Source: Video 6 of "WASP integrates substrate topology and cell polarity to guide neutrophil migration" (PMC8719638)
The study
The authors tag WASP at its own gene in human HL-60 cells, differentiated into neutrophil-like cells, and use live microscopy to ask where WASP goes in moving cells and what controls this.

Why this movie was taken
It is part of the basic description of WASP dynamics in a single migrating cell. Grey shows endogenous WASP tagged with mNeonGreen2, with no knockout or drug named. Cells were normally filmed under agarose at 37°C; the exact imaging mode (TIRF or confocal) is not given for this movie. Each frame was re-centred on the cell's centre of mass, so the cell stays in place; it was oriented to migrate roughly left to right. Left panel: WASP alone. Right panel: the same images with tracks of a hand-checked subset of WASP spots; track colour gives relative time within each spot's own duration (colour order not stated). Clock in min:s, 00:00 to 00:41, 42 frames, about 1 s apart. Scale bar 5 µm.

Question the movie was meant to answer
How do individual WASP spots behave over time, and where are they relative to the cell's own front and rear?

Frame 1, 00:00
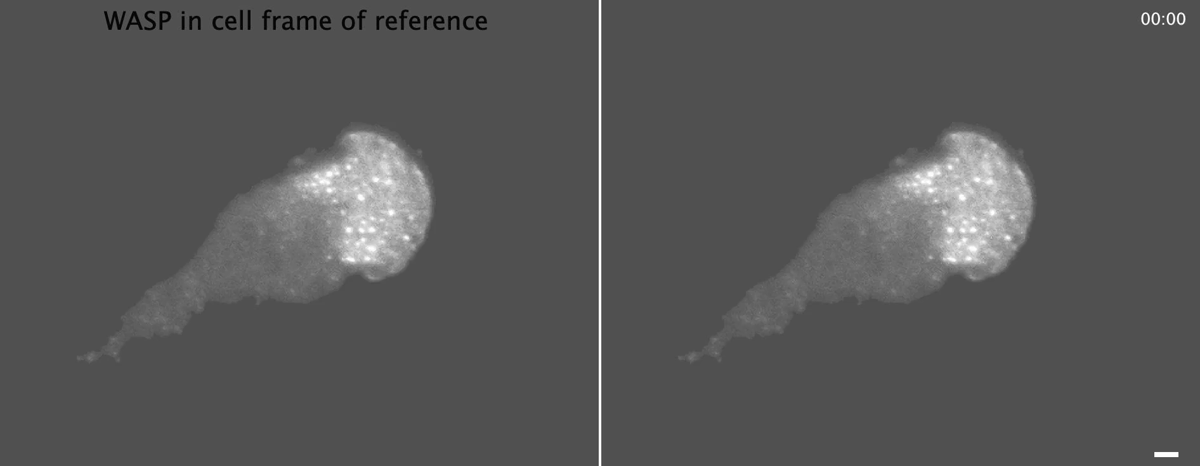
A neutrophil crawls by pushing out a broad, actin-rich front while myosin contracts and retracts its narrow rear. WASP helps build the front's actin. From other work, it is held folded and inactive until Cdc42-GTP, PIP2 and SH3 adaptors open it at the membrane, where it switches on Arp2/3 to grow branched filaments. The related WAVE complex is usually credited with pushing the leading edge itself, while WASP-family proteins often gather in small spots, for example at endocytic sites or inward-bent membrane. Because the tag is on the endogenous gene, the signal reports WASP's own location, though not whether it is active. The cell-centred view lets us ask how long each spot lasts and where it sits between front and rear.

This cell is already strongly polarised, with a rounded, spread front and a tapering tail. WASP is concentrated in the front as dozens of discrete spots, densest in two groups at the flanks where the front meets the cell body, plus a thin, fainter line along part of the leading edge. The body and tail hold mostly dim, diffuse WASP, probably the cytosolic pool. That abrupt boundary suggests recruitment is confined to the front, although closer membrane contact there could exaggerate the contrast. One frame cannot yet show spot lifetimes or movement.

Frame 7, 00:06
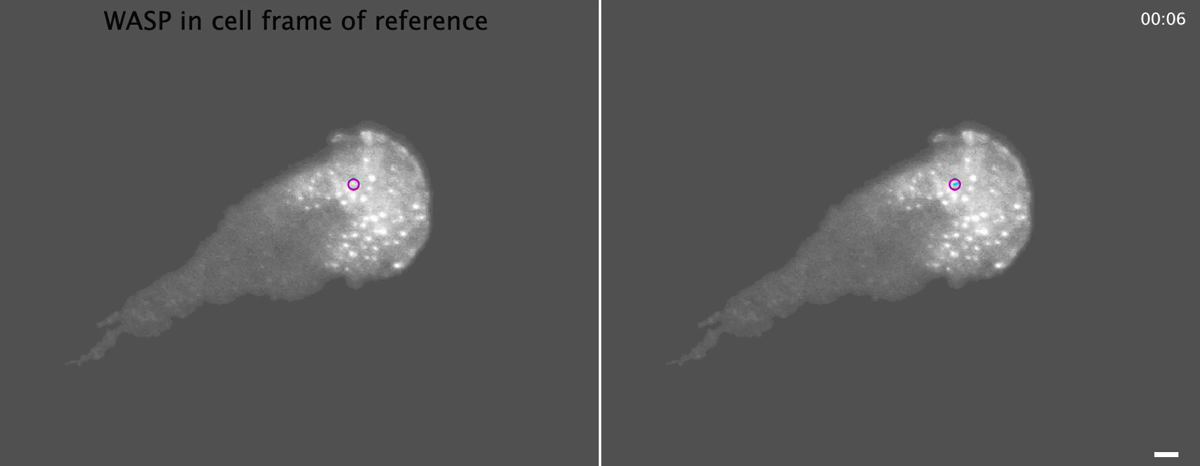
WASP spots are outlasting this interval: many can be followed for several seconds, while they shift rearward together relative to the cell, by about 4 µm in 6 s on the scale bar. Because the view moves with the cell, spots held still against the substrate would appear to slip back as the cell advances, so this drift need not mean active transport. The rate, about 0.7 µm/s, is fast for these cells (another cell of this study, in Video 3, crawls at about 0.2 µm/s), so the bar may overstate distances. Retrograde actin flow is an alternative this view cannot exclude.

The upper flank group thins and dims as it nears the cell body, suggesting WASP is released there. Meanwhile WASP brightens along parts of the front margin, with patches at the upper edge and compact spots at the rim. Recruitment is therefore probably being renewed at the front while the rearmost spots fade, keeping the overall polarity steady. The tail remains dim. The first tracked spot, just marked well behind the leading edge, has too short a path to show its direction or lifetime.

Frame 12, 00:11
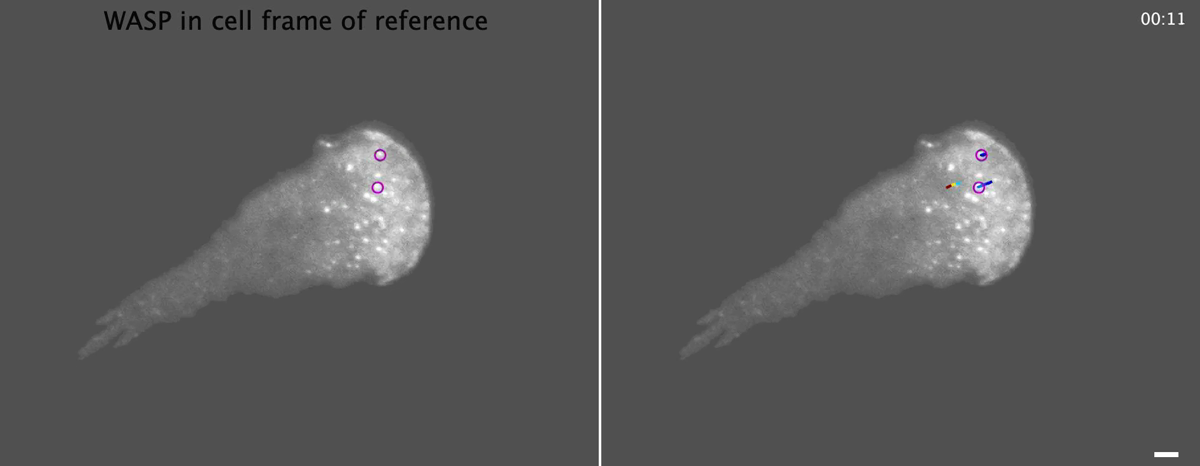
WASP spots are turning over while the polarised recruitment zone stays at the front. The first tracked spot dims, slips toward the cell body and its track ends by 00:09, a few seconds after marking began. Two new ones are marked farther forward, at 00:08 and then 00:10, the second nearer the leading edge. The upper flank group has largely disappeared and the lower one has thinned, supporting release of WASP near the body. New spots probably form in freshly advanced membrane, then lose WASP as the front moves past, though two tracks are few.

The spot marked at 00:08 drifts rearward a little over 2 µm in 3 s by the scale bar. That bar also makes this cell nearly 70 µm long, about three times the length of other cells in the study, and its spots several times wider. Distances here are therefore probably overstated at least threefold; the true slip would then be near 0.2–0.3 µm/s, an ordinary crawling speed for these cells.

WASP also gathers into a short line at the lower front margin. The thin tail fibre shortens into stubby prongs, consistent with rear retraction.

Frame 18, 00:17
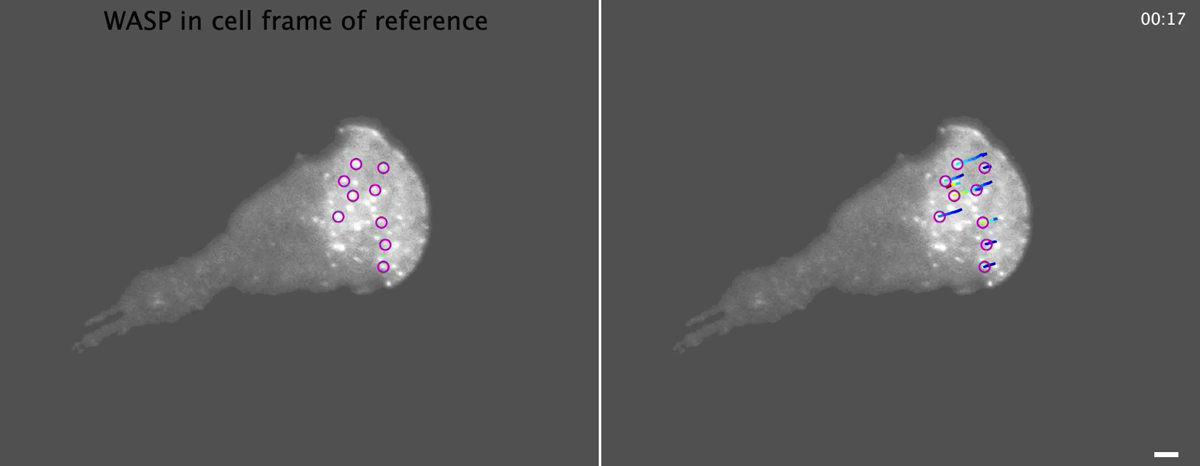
WASP spots now move as a coherent population: nine are marked, and all slip rearward along nearly parallel paths at similar speed, just under 1 µm/s by the scale bar, wherever they sit in the front. A small WASP-positive nub on the upper flank falls back at about the same rate before fading. The simplest reading is that spots stay nearly fixed against the substrate while the cell advances over them, though actin flow could add to the drift.

Most newly marked spots begin a short distance behind the leading edge, supporting nucleation in recently advanced membrane. The spot marked at 00:08 is still tracked after 9 s, so lifetimes clearly vary. Meanwhile the fine spots at the lower flank disappear, leaving a sharp rear boundary to the WASP zone, probably because WASP is released there.

The upper margin keeps its WASP line. The tail narrows, but its prongs lengthen again, so the earlier shortening was not steady retraction.

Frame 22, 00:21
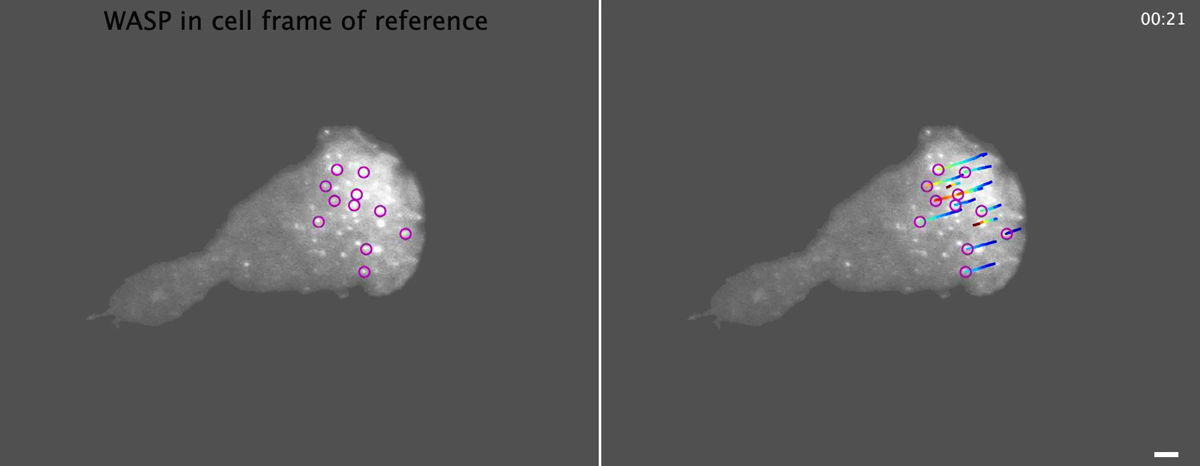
The neutrophil pulls in its rear, and the spots behave like marks on a fixed surface beneath it. Those tracked throughout fall back a little over 4 µm in 4 s by the scale bar, fastest from 00:19, yet their mutual spacing barely changes, from mid-front to near the cell body. The leading edge falls back with them by more than 1 µm in this cell-centred view, while the tail tip moves several micrometres toward the centre. The faster slip therefore probably comes from the retracting rear carrying the cell's centre forward, not from a faster front. In Video 3 of this study, spots in an adherent cell stay still on the substrate, but flow rearward when EDTA disengages integrins; that favours anchored spots here.

Spots also have individual lifetimes: one ends in mid-front by 00:20 while neighbours persist. Rearmost spots dim, and new ones are marked, one close behind the leading edge. A brief spot in the cell body, brightest at 00:20, is an exception to front restriction, possibly a vesicle.

The upper front margin loses its continuous WASP line and becomes indented as hazy signal brightens behind it, perhaps membrane folding or closer contact rather than recruitment. The tail prongs shorten and its end rounds up, consistent with retraction.

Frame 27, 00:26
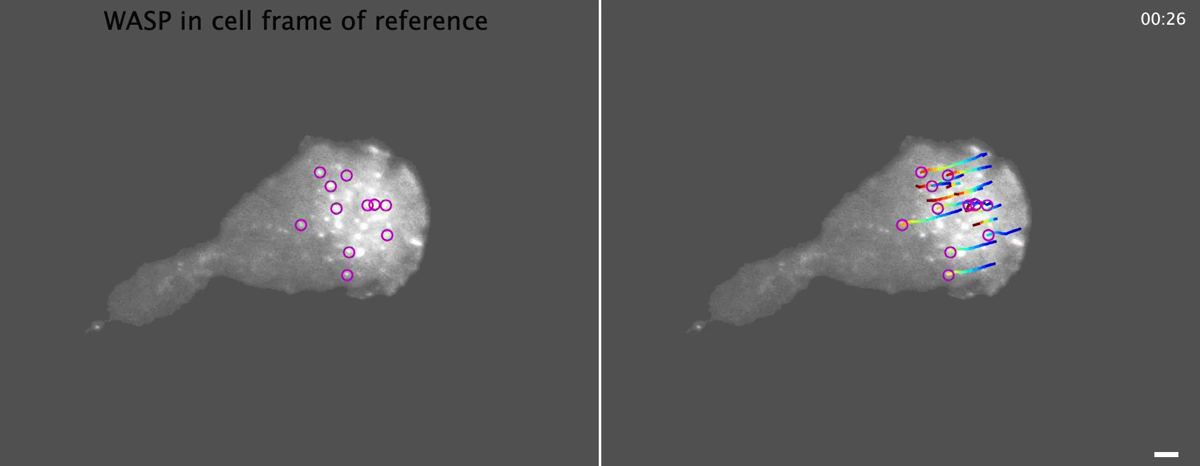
The cell keeps WASP polarised through continuing spot turnover, while the surviving spots still fall back together. Those followed throughout slip just under 4 µm in 5 s by the scale bar, slower than in the previous interval, and they slow alike from near the leading edge to the cell body. The leading edge has not slowed: it moves ahead of the spots at about 0.9 µm/s by the bar, slightly faster than before, while the rear makes little net progress. If the spots are anchored, the slower slip means that the cell's centre is lagging behind a steadily advancing front.

Four marked spots end by 00:26, two in mid-front and two near the body. Another of similar slip survives even farther back, so position alone does not set lifetime. New spots are marked mostly in mid-front.

WASP brightens again along the upper front margin from about 00:24, and a compact streak appears low on the leading rim by 00:25, so rim recruitment is intermittent and local. The body spot has almost faded by 00:23. The tail prongs give way to a single beaded fibre, probably drawn-out membrane rather than WASP recruitment.

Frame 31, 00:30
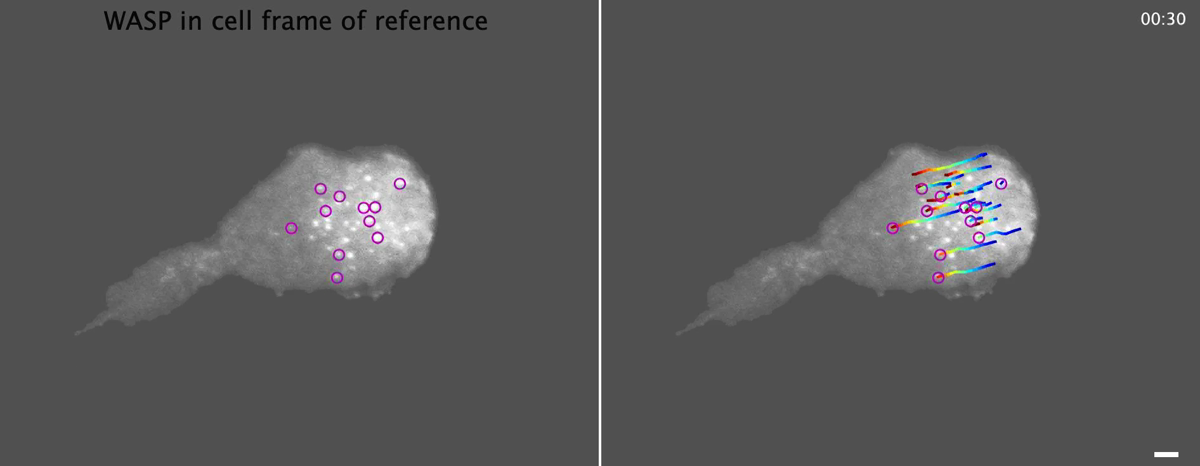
The neutrophil stretches: its front keeps advancing while its rear holds back. The WASP spots fall back more slowly again, a little over 2 µm in 4 s by the scale bar, and do so alike from mid-front to near the cell body. Yet the leading edge moves ahead of them at about 1 µm/s by the bar, no slower than before, and the cell lengthens. If the spots are anchored, the slow slip reflects a lagging centre, not a slowing front. The tail fibre loses its bright bead and lengthens until 00:29, perhaps because its tip stays attached as the cell advances.

Lifetimes vary widely: three tracked spots end, in mid-front after about 4 s and on the upper side after about 11 and 20 s. A fourth, marked from 00:27, dims and loses its mark at 00:30, but weak signal remains at its place. The rearmost marked spot survives well behind the main group but is now faint, so WASP is probably leaving it gradually. A new spot marked behind the leading edge at 00:30 adds to the evidence for assembly in recently advanced membrane.

The WASP line along the upper margin and the streak on the leading rim have both faded by 00:28, yet the front stays broad, so bright rim recruitment is not continuously needed to keep its shape.

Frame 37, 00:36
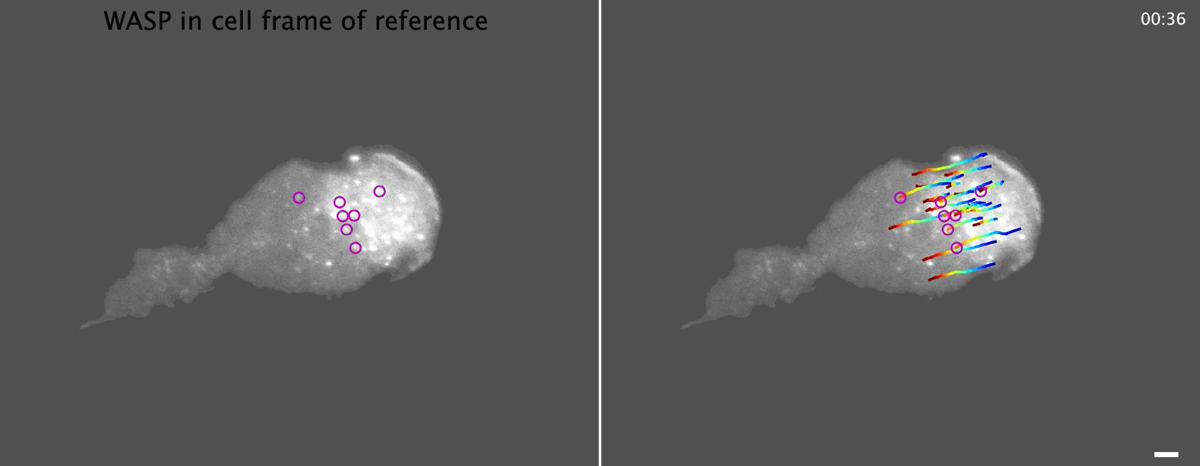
The neutrophil's rear catches up with its front while older WASP spots are carried rearward and end. Surviving spots slip together by about 5 µm in 6 s by the scale bar, including a shared burst at 00:31–00:33. During that burst the leading edge also drops back in the cell-centred view and keeps its usual lead over the spots, about 1 µm/s by the bar, while the cell shortens. The front therefore did not surge; the body and rear probably moved forward and carried the cell's centre with them, as expected when a stretched rear retracts.

Five tracks end between 00:31 and 00:35, all in the rear half of the marked group, while the spot marked near the edge at 00:30 persists. The circle that lapsed at 00:30 returns at 00:31 in the same place among its neighbours, and no other spot is newly marked; hand selection means this need not reflect less nucleation.

From 00:33 hazy signal brightens across the front, and a WASP line strengthens just inside the upper leading margin. The line probably reflects recruitment, whereas the haze could also come from a thicker or more closely apposed front. The lower front margin folds, and the tail shortens and crinkles, consistent with retraction.

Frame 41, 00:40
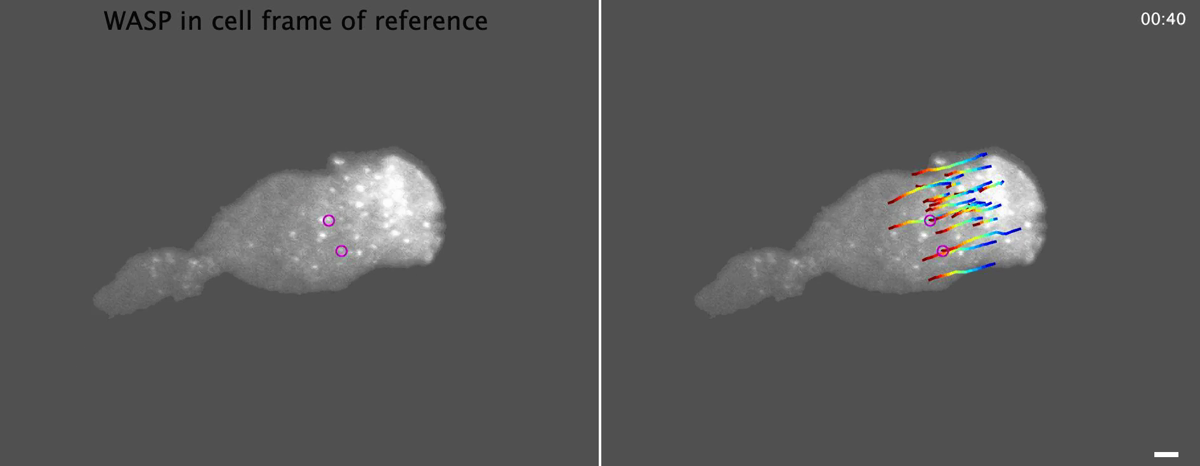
The neutrophil draws in the last of its trailing fibre while older WASP spots at its front are lost. The fibre shortens and is no longer visible at 00:39, so the tail tip moves about 5 µm toward the cell centre by the scale bar and leaves a rounded end. That fits release of a rear attachment followed by contraction, although the fibre could also have left focus.

Surviving spots slip back together by about 3 µm in 4 s, slower than the last burst, and the leading edge keeps its steady lead over them. Five tracks end: the foremost by 00:37, after only about 6 s, and the faint rearmost one by 00:40. Lifetime is therefore not set by reaching the body. No new spots are marked, perhaps because complete tracks were preferred near the movie's end.

The hazy signal withdraws toward the leading edge as the spots fall back, leaving discrete spots in dimmer cell body. The rear boundary of the WASP zone is therefore not always sharp, and spots and haze may be separate. The upper-margin WASP line breaks up as the lower front unfolds, so the rim line again proves transient.

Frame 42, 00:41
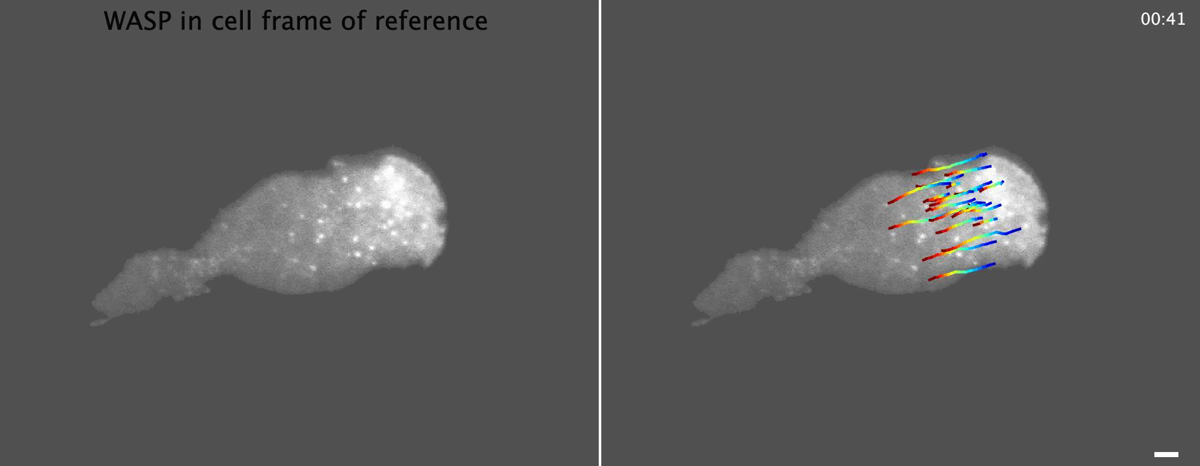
The neutrophil ends the movie still polarised, with WASP spots in its front half and little visible change over this last second. The final two tracks end. One spot was already faint at 00:40; the other was still clear then and drops to a weak remnant within a second, so WASP can probably leave a spot quickly. Brighter untracked neighbours persist, again pointing to individual lifetimes. Spots shift together by only about 0.4 µm, too small to interpret alone.

A thin fibre is visible again at the tail tip, so some membrane may have stayed tethered, or the fibre briefly left focus.

Overall, tracked spots are first marked behind the leading edge, last from about 3 to 20 s, and fall back together along nearly parallel paths. This best fits spots held against the substrate beneath an advancing cell, as seen directly in another cell of this study (Video 3), but confirming it here needs the substrate frame. The movie cannot show what they attach to, or whether their WASP is active.

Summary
A crawling neutrophil keeps a broad actin-building front and a contractile rear. WASP, which can switch on Arp2/3 to grow branched actin, is recruited from a dim, diffuse pool into spots at the front. At 00:00 dozens of spots fill the front, with dense groups at both flanks; most of the upper group is gone and the lower one thinner by 00:11. From 00:06 marked spots, most first seen a short way behind the leading edge, slip rearward along parallel paths and end individually, so turnover renews the pattern without the cell losing polarity. Their shared slip is fast as the rear pulls in (00:19–00:21), slow as the cell stretches (00:26–00:30) and fast again at 00:31–00:33, while from about 00:26 the leading edge moves ahead of them at a nearly constant rate. WASP lines along the front margin come and go. Hazy signal brightens across the front from 00:33 and draws toward the leading edge by 00:40. The tail shortens and rounds, though a thin fibre remains at 00:41. Whether the WASP is active is not shown.

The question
Largely answered in the cell's own frame. The 21 marked spots start a typical one-eighth of a cell length behind the leading edge, end about one-quarter back (at most two-fifths), and are marked for about 3 to 20 s. The paths at 00:26 and the accumulated tracks at 00:41 show this best; the track colours fit early at the front and late toward the body. Some spots reach the body (00:36, 00:41). The shared slip suggests spots fixed to the substrate beneath an advancing cell. This view cannot exclude actin flow, but in Video 3 spots of an adherent cell stay still on the substrate and flow rearward only in the cell treated with EDTA, which disengages integrins. The tracks are a hand-checked subset, and some spots are visible before marking, so lifetimes and birth positions are not a full census. Absolute distances are doubtful: the scale bar makes this cell about three times longer, and its spots several times wider, than in the study's other movies.

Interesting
1. Spots slow and speed up together while the leading edge keeps a steadier lead over them, nearly constant from 00:26. If the spots are anchored, the front advances steadily and the rear catches up in steps, moving the cell's centre. The shared change and the steady lead are clear; the link to rear release is moderately supported, since the cell lengthens before the burst and shortens during it. Test: track spots, leading edge and tail in the substrate frame, with a myosin marker.

2. WASP forms intermittent lines at the front margin, yet the front stays broad when they fade (00:28). Rim WASP may serve local folding or brief protrusion rather than sustain the front. Moderate confidence in the intermittency, low in the role. Test: co-image WAVE and a membrane marker, then repeat with WASP removed.

3. Haze brightens and withdraws while discrete spots persist, so the two may be separate: a diffuse membrane or cytosolic pool versus stable assemblies. Low confidence, because thickness or closer contact could produce haze. Test: ratio WASP against volume and membrane markers in TIRF, and measure exchange by photobleaching.

